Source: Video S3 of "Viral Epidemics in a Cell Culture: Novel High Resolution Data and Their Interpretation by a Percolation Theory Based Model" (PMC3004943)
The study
The authors expose confluent monolayers of primary mouse astrocytes (from newborn brains) to a GFP-expressing pseudorabies virus, image large areas of the culture over time, and compare the number and positions of infected cells with a simple computer model.

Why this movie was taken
It is one of three large-scale time-lapse recordings made at different virus doses; this is the "highest" titer, 1.25×10^6 PFU/ml. The virus, Ba-DupGreen (BDG), carries GFP under a cytomegalovirus immediate-early promoter, so an infected cell makes GFP early in infection; GFP is shown here as grey-to-white brightness. In the general protocol, cultures were exposed to virus for 1 h and then washed. The frame is a stitched mosaic of 3×3 adjoining microscope fields, so straight seams are field borders. Images were taken every 10-20 min with a 10x or 20x objective. The red clock, apparently hours:minutes, runs from 00:00 to 31:46; its exact offset from virus exposure is not stated. No scale bar is given.

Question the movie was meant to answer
At this virus dose, when and where does GFP signal appear in the monolayer, and how does its distribution change over time, if at all?

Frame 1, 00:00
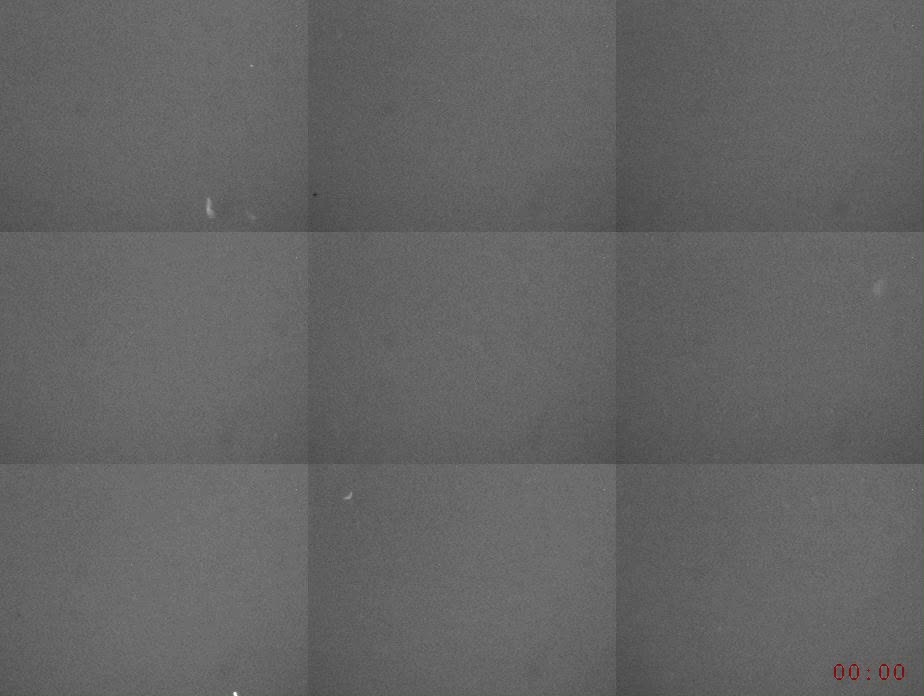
The culture is a confluent sheet of primary mouse astrocytes meeting a high dose of pseudorabies virus, and almost none of the cells is yet making detectable GFP. In other work, this alphaherpesvirus fuses with the cell surface, its capsid travels along microtubules to the nuclear pore, and viral DNA enters the nucleus. There, the CMV immediate-early promoter can be read by host RNA polymerase II before viral DNA replicates, so GFP reports early viral gene expression rather than new virions. Progeny usually follow hours later and reach neighbours by release or across cell contacts.

The experiment asks whether infection appears in scattered cells at once, as expected from random first-round hits, or grows outward from founders. At this dose, many cells probably received virus directly, though astrocytes may differ in susceptibility or antiviral defence.

For now the monolayer shows only near-uniform background, and unlabelled cells cannot be outlined. The few isolated bright objects could be early expressers, autofluorescent cells or debris; only later brightening would tell. This darkness does not mean the cells are uninfected: entry, transcription, translation and GFP maturation all precede a visible signal, and the clock's offset from exposure is unknown.

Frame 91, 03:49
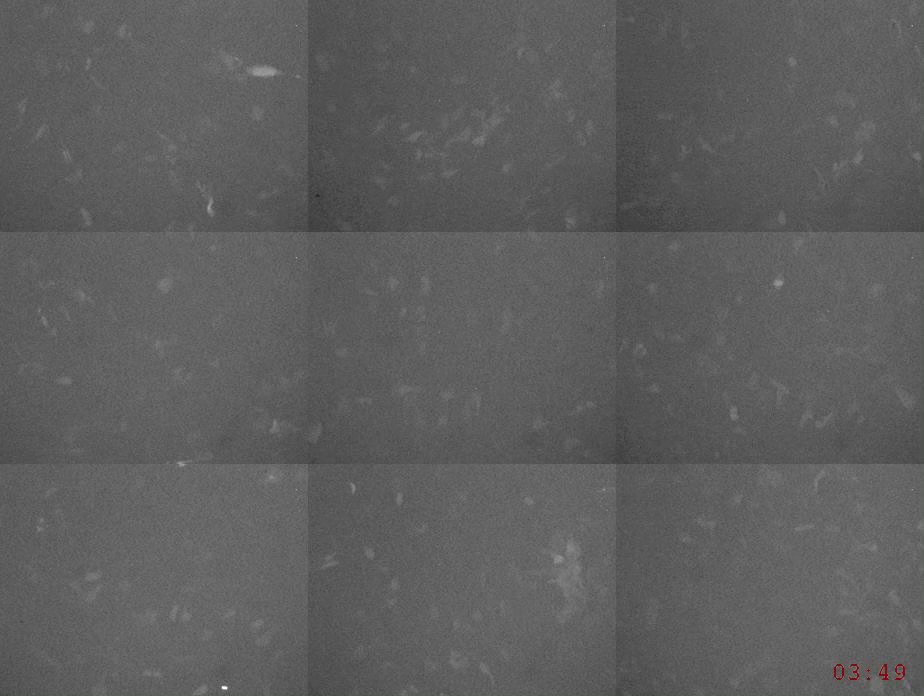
Many astrocytes across the sheet have begun expressing viral genes within a few hours of one another, the pattern expected from a direct first round of infection. GFP is barely detectable in a few places around 01:02, reaches scattered cells by 01:43, and by 03:49 marks many dim, separate cells in all nine fields. These cells keep brightening where they first appeared, probably because GFP is made faster than it is lost. No ring or front grows from early cells, and pseudorabies usually needs longer than this to make progeny, so cell-to-cell spread is an unlikely source.

Expression is uneven: one spindle-shaped cell outshines most others, and loose groups light up together. Differences in genomes received, entry time or promoter activity could explain this, with local virus clumping or shared susceptibility behind the groups. Dark cells may be uninfected or still below detection.

The objects bright at 00:00 have not brightened clearly, so most were probably not early expressers.

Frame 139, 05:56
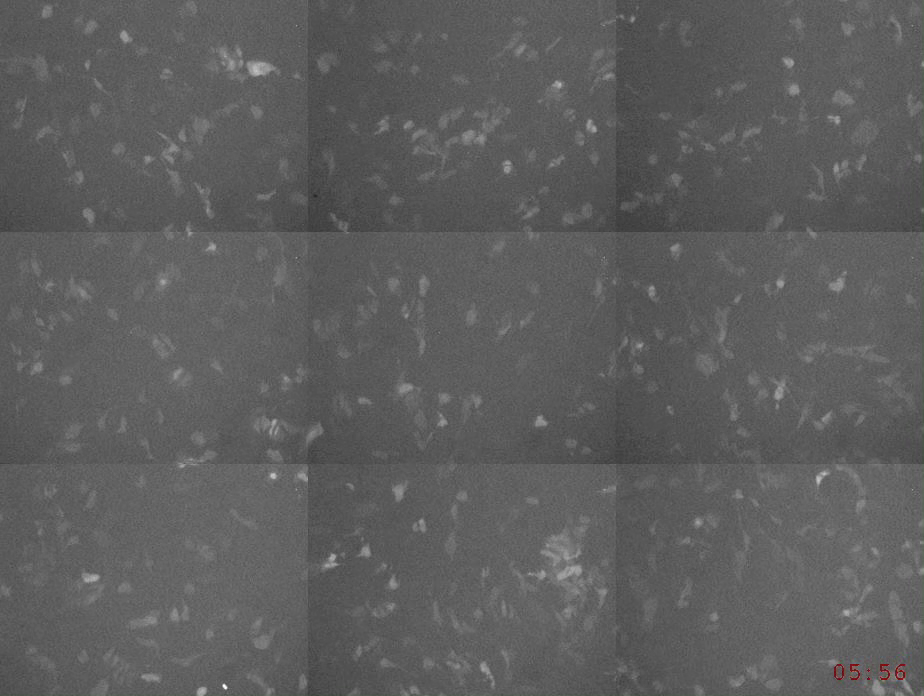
The first round of infection is still unfolding: astrocytes already expressing GFP make more of it, while others cross the detection threshold between them. Both changes proceed steadily in all nine fields, with no front moving out from the earliest cells. The neighbours of the brightest spindle-shaped cell might suggest local spread, but some were already faintly lit at 03:49. The dense group likewise brightens within roughly its original outline, resolving into separate cells.

Late starters probably received fewer genomes or were slower to deliver or transcribe them. In early starters, viral DNA replication may now be adding promoter templates, though GFP accumulation alone could explain the rise. New virions may be forming, but cells they infected would need further time to glow.

Broad, flat astrocytes look dim beside compact ones, partly because thicker cells stack more GFP in the light path. The bright spindle cell has become shorter and blunter, possibly an early cytopathic retraction.

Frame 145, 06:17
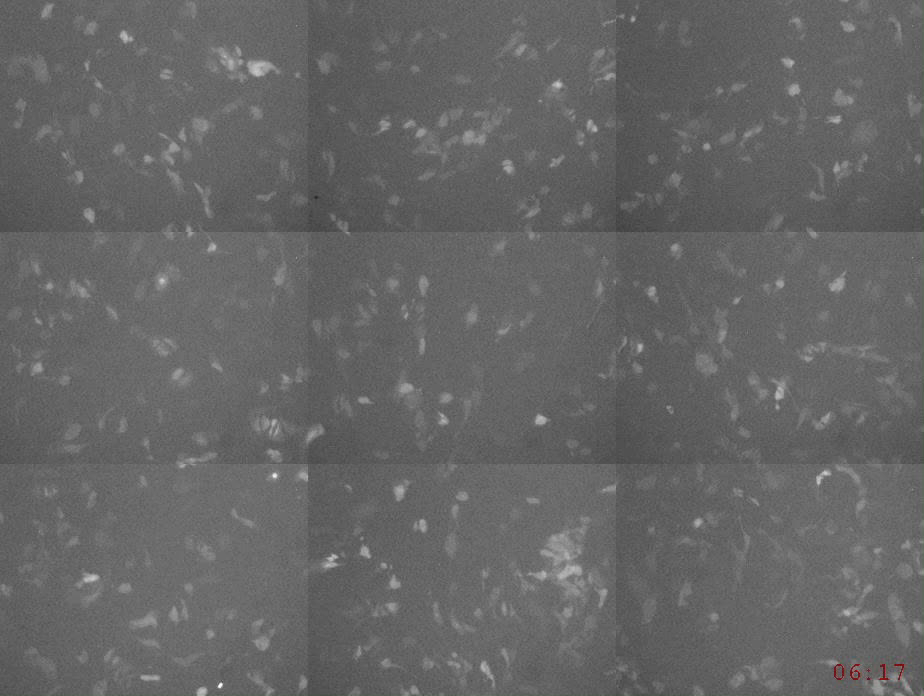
The infected astrocytes stay in much the same state over these 21 minutes. Nearly every expressing cell can be matched to one already lit at 05:56, and no cluster has gained a new rim of glowing neighbours. Continued GFP synthesis probably adds a little signal per cell, but the sheet is sharper and its background slightly brighter across several fields, so a focus or exposure change could explain much of the apparent brightening and some faint cells seeming new.

The crisper view shows GFP reaching along thin, branching processes and through the long curved cells, as expected of a small soluble protein that diffuses through the cytoplasm. It therefore reports which cell is expressing viral genes, not where virions are or which way they travel.

The brightest spindle cell keeps its blunt body and short tail, so its possible retraction has not visibly advanced, and there is no widespread rounding or loss of infected cells.

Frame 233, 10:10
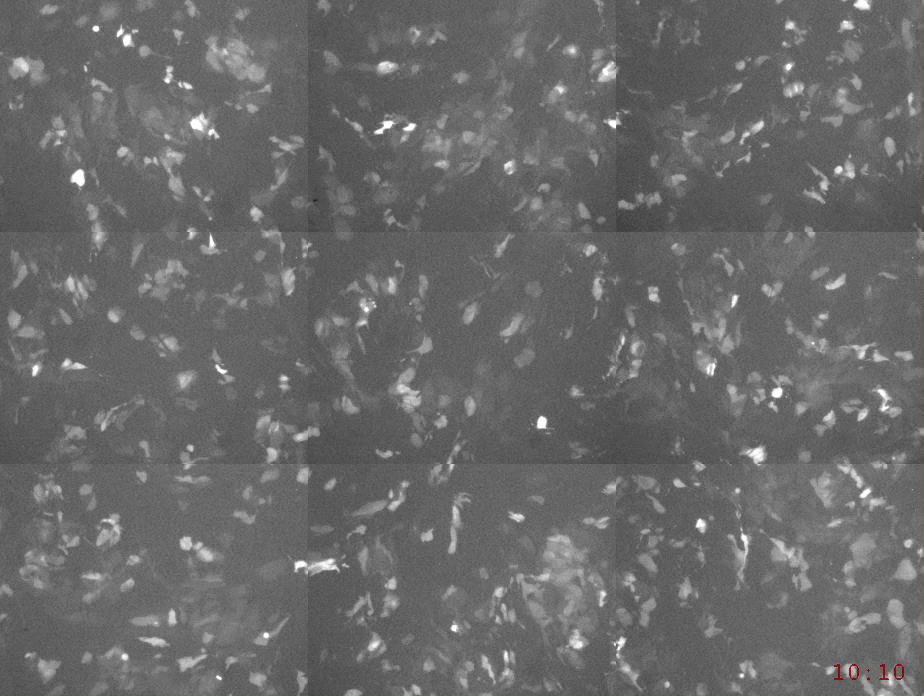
Viral gene expression deepens and spreads to more astrocytes over these four hours, and the first infected cells die. Cells already lit keep brightening in all nine fields, and dim cells appear between them without a sweeping front. From about 08:03, though, new GFP is commonest within one or two cell widths of earlier expressers, a bias absent from 03:49 to 06:17. In the same study's lowest-dose movie, dim flat cells ring one clearly tracked founder about five hours after it lights up, so progeny may now be reaching neighbours here too. Late first-round expressers, and growth or glare of the early cells, could still contribute.

Broad, faint cells now show around the compact bright ones, clearly in the upper-left group. Several dense groups look larger and their borders blurrier; overlapping flat cells could cause this, and cell fusion is possible but unproven.

Some bright astrocytes contract, round up and disappear. One low in the lower-left field shortens to a sphere and is gone by 08:24, and one beside the dense lower-central group is round for about an hour and gone by 09:28. Each loss takes no more than one 21-minute step, which fits detachment or membrane rupture. The formerly brightest spindle cell instead dims into its group, through flattening, leakage or fusion.

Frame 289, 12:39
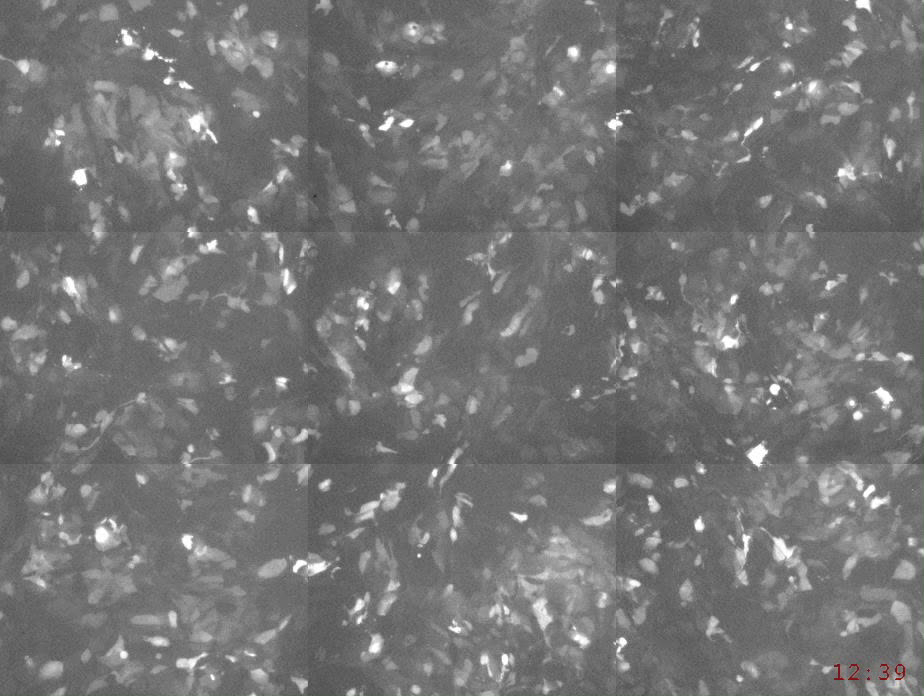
The infection now combines continued GFP build-up in broad, flat cells with further loss of individual bright ones. A compact, very bright astrocyte in the central field still has short processes at 10:10, rounds up by about 10:53 while its processes shrink to a small fragment, stays bright at 11:35, and is gone with that fragment by 11:56. In the upper-right field another draws in a long process, becomes spherical and is gone by 12:18. That fits cytopathic rounding followed by detachment or membrane rupture; fading of the reporter alone should be slower. Most infected cells remain attached, so death is not synchronous, probably reflecting differences in viral load and time since entry.

Meanwhile, flat astrocytes emerge gradually in the former dark spaces, notably in the upper-left group and around the dense lower-central one, where individual borders remain distinguishable, giving no support for wholesale fusion. Their GFP gain is strongest next to cells lit by 06:17 and falls off with distance, and they resemble the dim cells that surround founders in the lower-dose movies. Many are therefore probably infected by progeny of the first round, although clustered slow first-round expressers and some glare from bright cells could add to the pattern.

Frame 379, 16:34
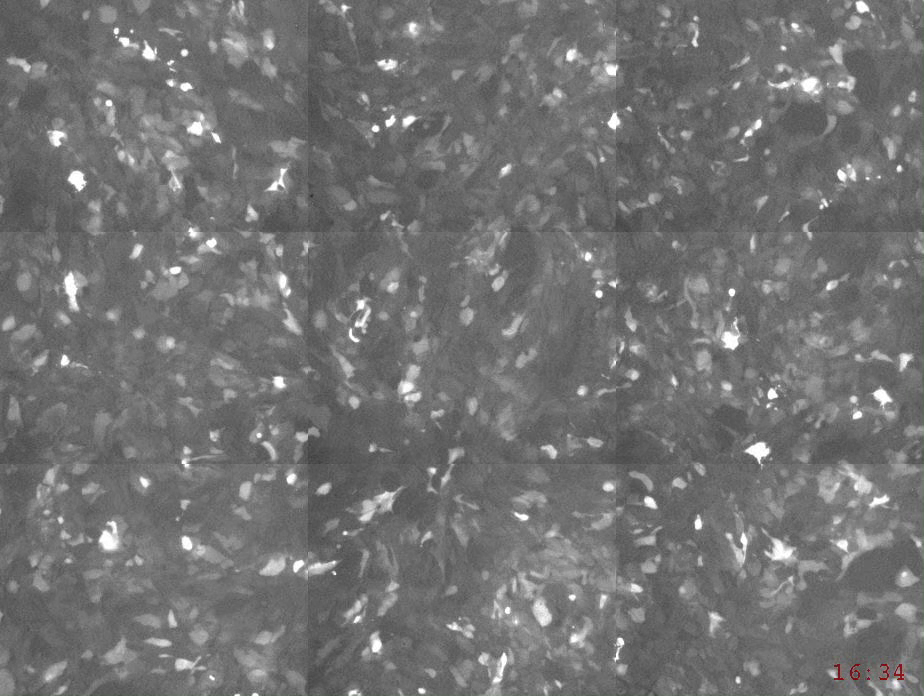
The infected astrocyte sheet is starting to lose its continuity just as the main rise in GFP ends. The brightest cells gain little contrast after about 13:22, and from 12:39 to 15:09 the remaining gain is greatest in areas furthest from the early expressers, so weakly lit flat cells now nearly fill the last dark spaces. Infection is probably running out of unlit cells nearby rather than advancing as a front.

Smooth-edged dark areas appear among them. The one at the lower right is already framed by brightening neighbours at 13:22, so it may have begun as cells that never lit, but it nearly doubles between 14:26 and 16:34. In the upper-right field, a patch that had matched the surrounding sheet darkens by 15:51, which does indicate opening. Elongated cells curve along some rims, and cells near the central-lower seam are drawn into a radial pattern. Tension on a sheet with weakening adhesions is a plausible cause. PRV also dismantles long actin stress fibres in epithelial cells (PMC4256261), so passive retraction, death and detachment are alternatives.

The broad upper-left group stands out less from the rest of its field after 15:30, partly because its surroundings fill in; contraction or GFP leakage may add to this. A few more round cells vanish, but many bright cells persist.

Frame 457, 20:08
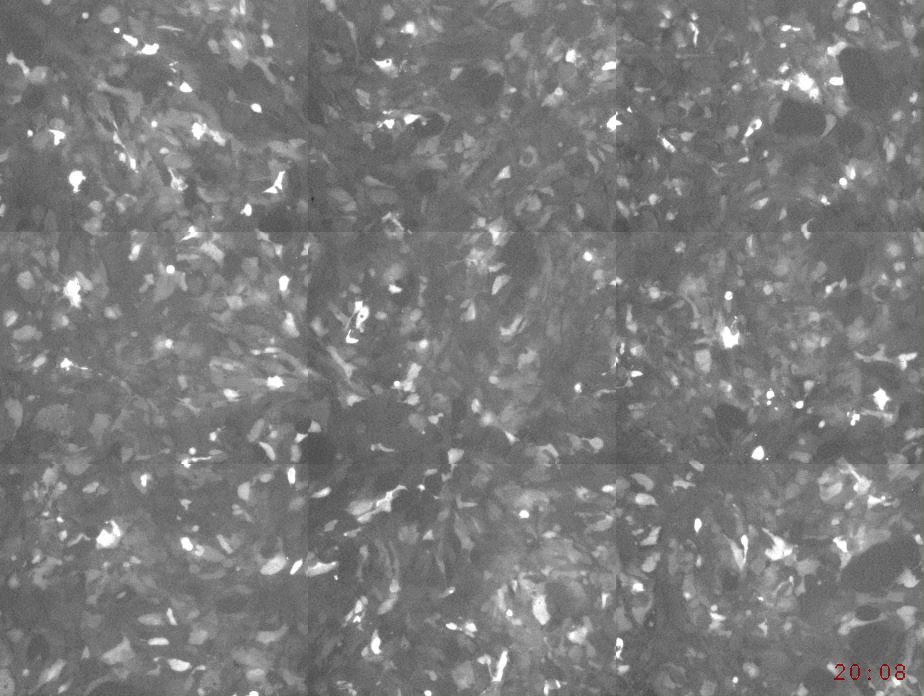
Contraction of individual astrocytes now accompanies the opening of the sheet, with outcomes that differ from cell to cell. In the upper-left group, a stretched cell brightens from 16:55, draws itself into a compact, very bright body with thin tails by 18:21, and is gone by 18:42, leaving a dark slit. To its right, another elongated cell becomes a spindle by 18:21, shortens by 19:25, and is still a small bright body at 20:08. The brightest angular cell low in the central-right field retracts after 19:04 to a rounded body and also remains. Shrinkage probably concentrates GFP already made and thickens the light path, so late brightening need not mean faster viral transcription; rounding can lead to loss within minutes or be survived for hours.

The largest upper-right gap grows by about half, its neighbour hardly changes, and a new gap opens in the upper-central field where the sheet had carried GFP. Elongated cells in the left-central field line up toward the seam with the central field. Tension redistributed through remaining adhesions could explain both, although cell loss clearly contributes.

Flat cells look brighter by 20:08, but the empty gaps brighten almost as much, so most of this is a change in overall image brightness. Their GFP has risen only slightly, and no front forms.

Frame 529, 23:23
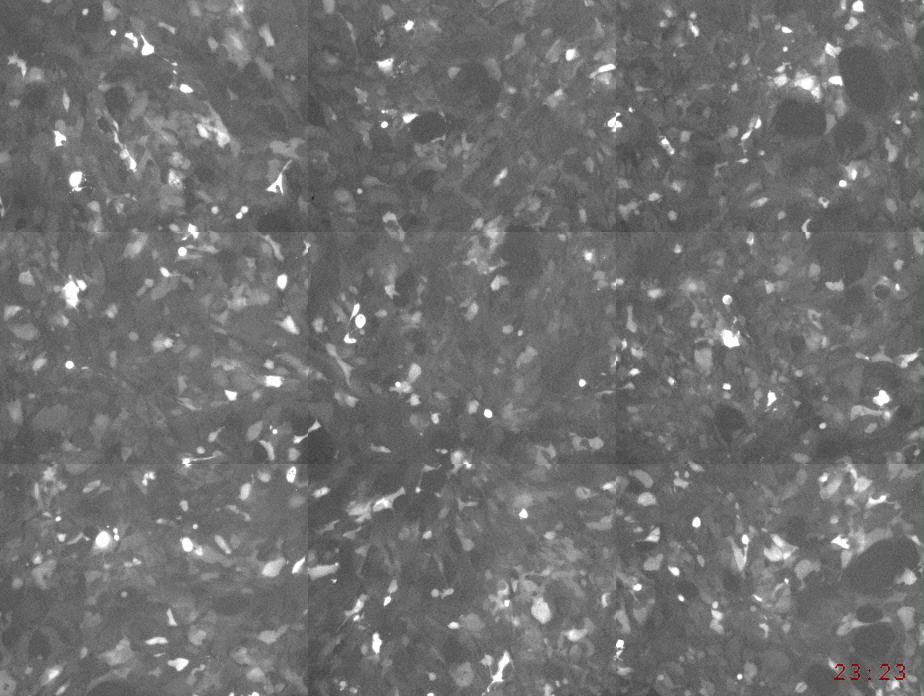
Cell death proceeds as brief, individual collapses, while GFP across the sheet stays on a plateau. The two astrocytes that had contracted to small bright bodies are now lost: the one low in the central-right field between 20:08 and 20:30, the upper-left one between 21:13 and 21:34. In the central field another cell becomes rounder and brighter by 22:39 and is gone by 23:01, leaving a small dark hole, and near the lower-right dense cells one is rounded at 22:18 and gone by 22:39. This timing fits adhesion and cytoskeletal collapse followed by detachment or membrane rupture, rather than GFP turnover. Other rounded cells stay bright throughout, so rounding does not set a fixed time to loss.

Flat cells look fainter by 23:23, but the empty gaps darken by the same amount. Measured against the gaps their GFP is nearly unchanged, so there is no sign here of waning viral expression, host shutoff or general leakage.

Gaps grow in the upper-central field and in the larger of the established upper-right pair, and in the left-central field one widens where a bright cell on its edge disappears at 20:51-21:13. Losing such cells therefore enlarges some openings directly, while continued retraction could explain others. No infection front appears, and losses remain scattered among surviving cells.

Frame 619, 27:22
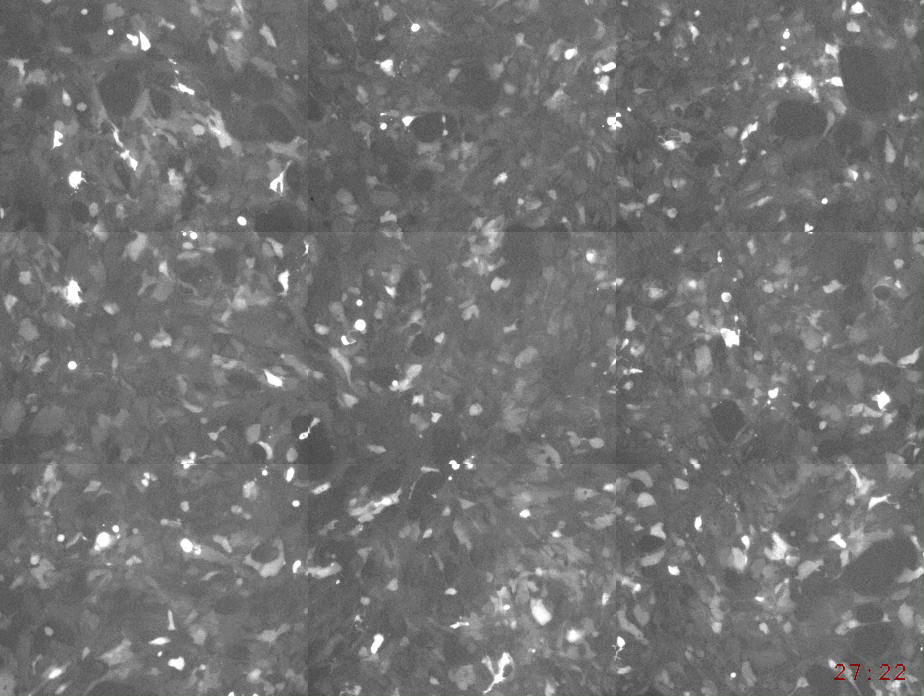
The infected sheet is losing cells faster while its GFP holds steady: about twenty bright bodies vanish abruptly in these four hours, roughly twice as many as in the preceding three. In the upper-left field an astrocyte bridging a small gap brightens and contracts to a rod by 24:49 and is gone by 25:11, so the openings on either side merge into one smooth-edged gap that grows to more than twice its 23:23 size by 26:39. The cell was apparently a tether across the hole. A second gap, to its right, is visible by 25:33 and enlarges through 27:22, with stretched cells outlining both, which fits tension on a weakly anchored sheet. The established central-right gap becomes more angular.

Routes to loss differ. A cell in the central field rounds and is gone by 23:44, and a compact one in the left-central field by 24:06. A bright triangular cell at the right of that field disappears between 24:27 and 24:49 without rounding first, which suggests abrupt detachment or rupture. By contrast, a spindle-shaped cell in the central field rounds up by 24:27 beside an already round one, and both persist for nearly three hours.

At the central-lower seam, a bright cell becomes compact as its thin, beaded process retracts, so the beads are probably remnants of the process rather than proof of apoptosis. Flat cells keep roughly stable GFP, and no front appears.

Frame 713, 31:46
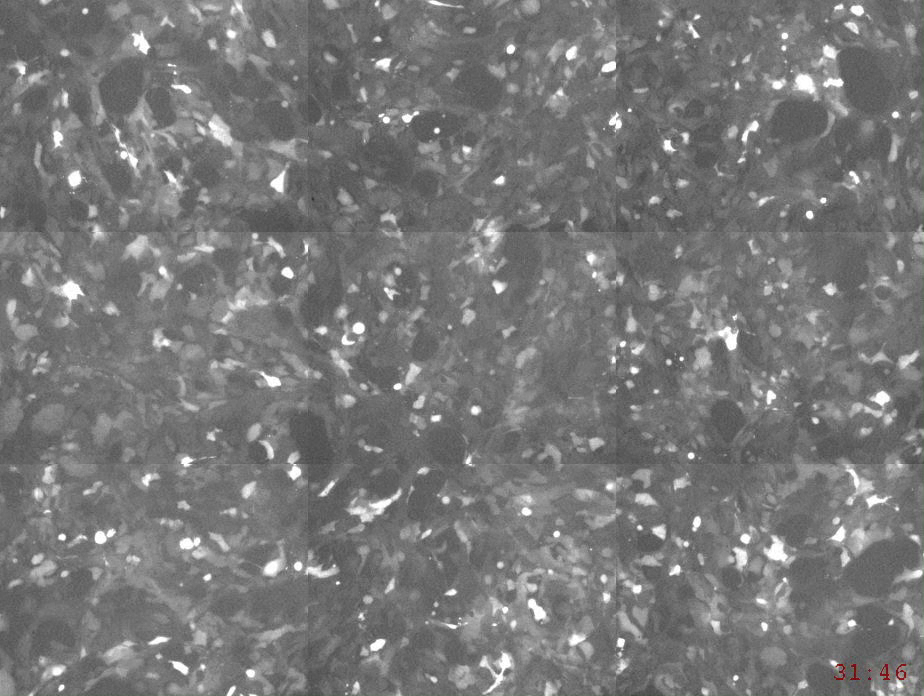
The sheet ends the recording still breaking up, and still widely GFP-positive. The bright astrocyte bridging the gap at the seam between the left-central and central fields shrinks through 28:50 and is gone by 29:11, leaving a larger, smoother hole, so it was probably one of the last tethers. In the lower-right field a stretched cell shortens, rounds up by 29:11 and is gone by 29:33, and a dark gap takes its place. Cell loss and gap opening are thus directly linked at both sites.

The delay from rounding to loss remains variable. In the central field, one of the paired round cells disappears between 27:44 and 28:05, while the other is still round and bright at 31:46. A round cell in the left-central field stays bright until 31:02 and vanishes by 31:24. In the dense lower-central group, the large bright cell constricts into lobes between 30:40 and 31:46, suggesting late fragmentation or contraction.

The second upper-left gap continues to widen, and dark openings spread in the lower-right field, while flat cells keep their GFP. Over the whole movie, infection began in scattered cells everywhere, as expected from direct first-round hits. The dim cells that then filled in first beside early expressers probably include a second round, although no front was needed to fill so densely seeded a sheet.

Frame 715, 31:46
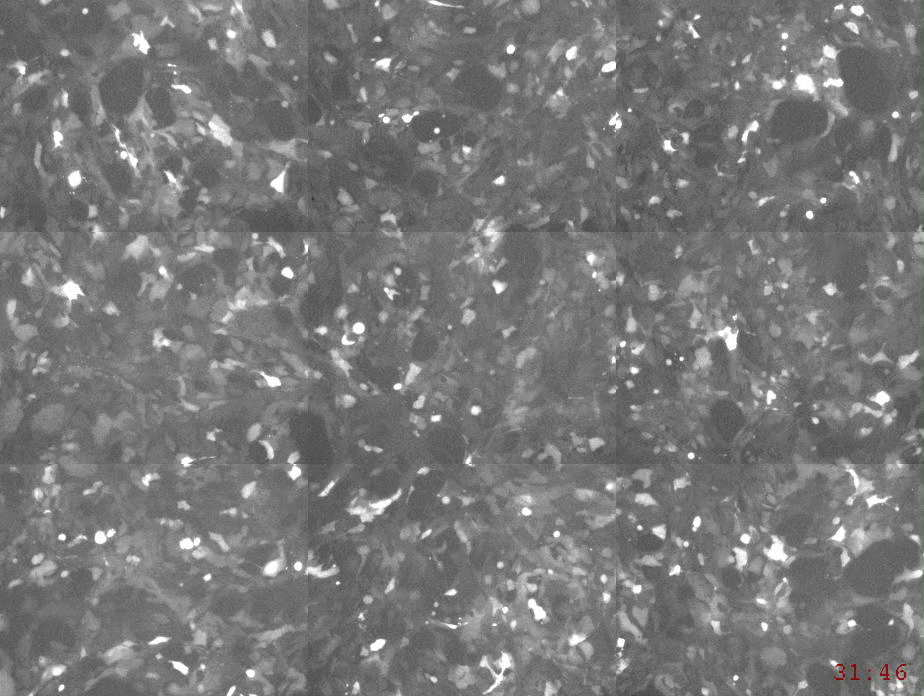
The infected astrocytes show no change here because no biological time has passed: the clock still reads 31:46, and every bright cell, process and gap matches the previous frame. This stillness therefore does not show that viral gene expression, contraction or cell loss has stopped, and the cells that vanished just before this point suggest the damage was still under way.

The last state remains a mixture of flat GFP-positive cells, compact bright bodies and smooth-edged gaps, all within one sheet that is still largely attached. Whether the remaining rounded cells would have detached, or the gaps widened further, lies beyond the recording.

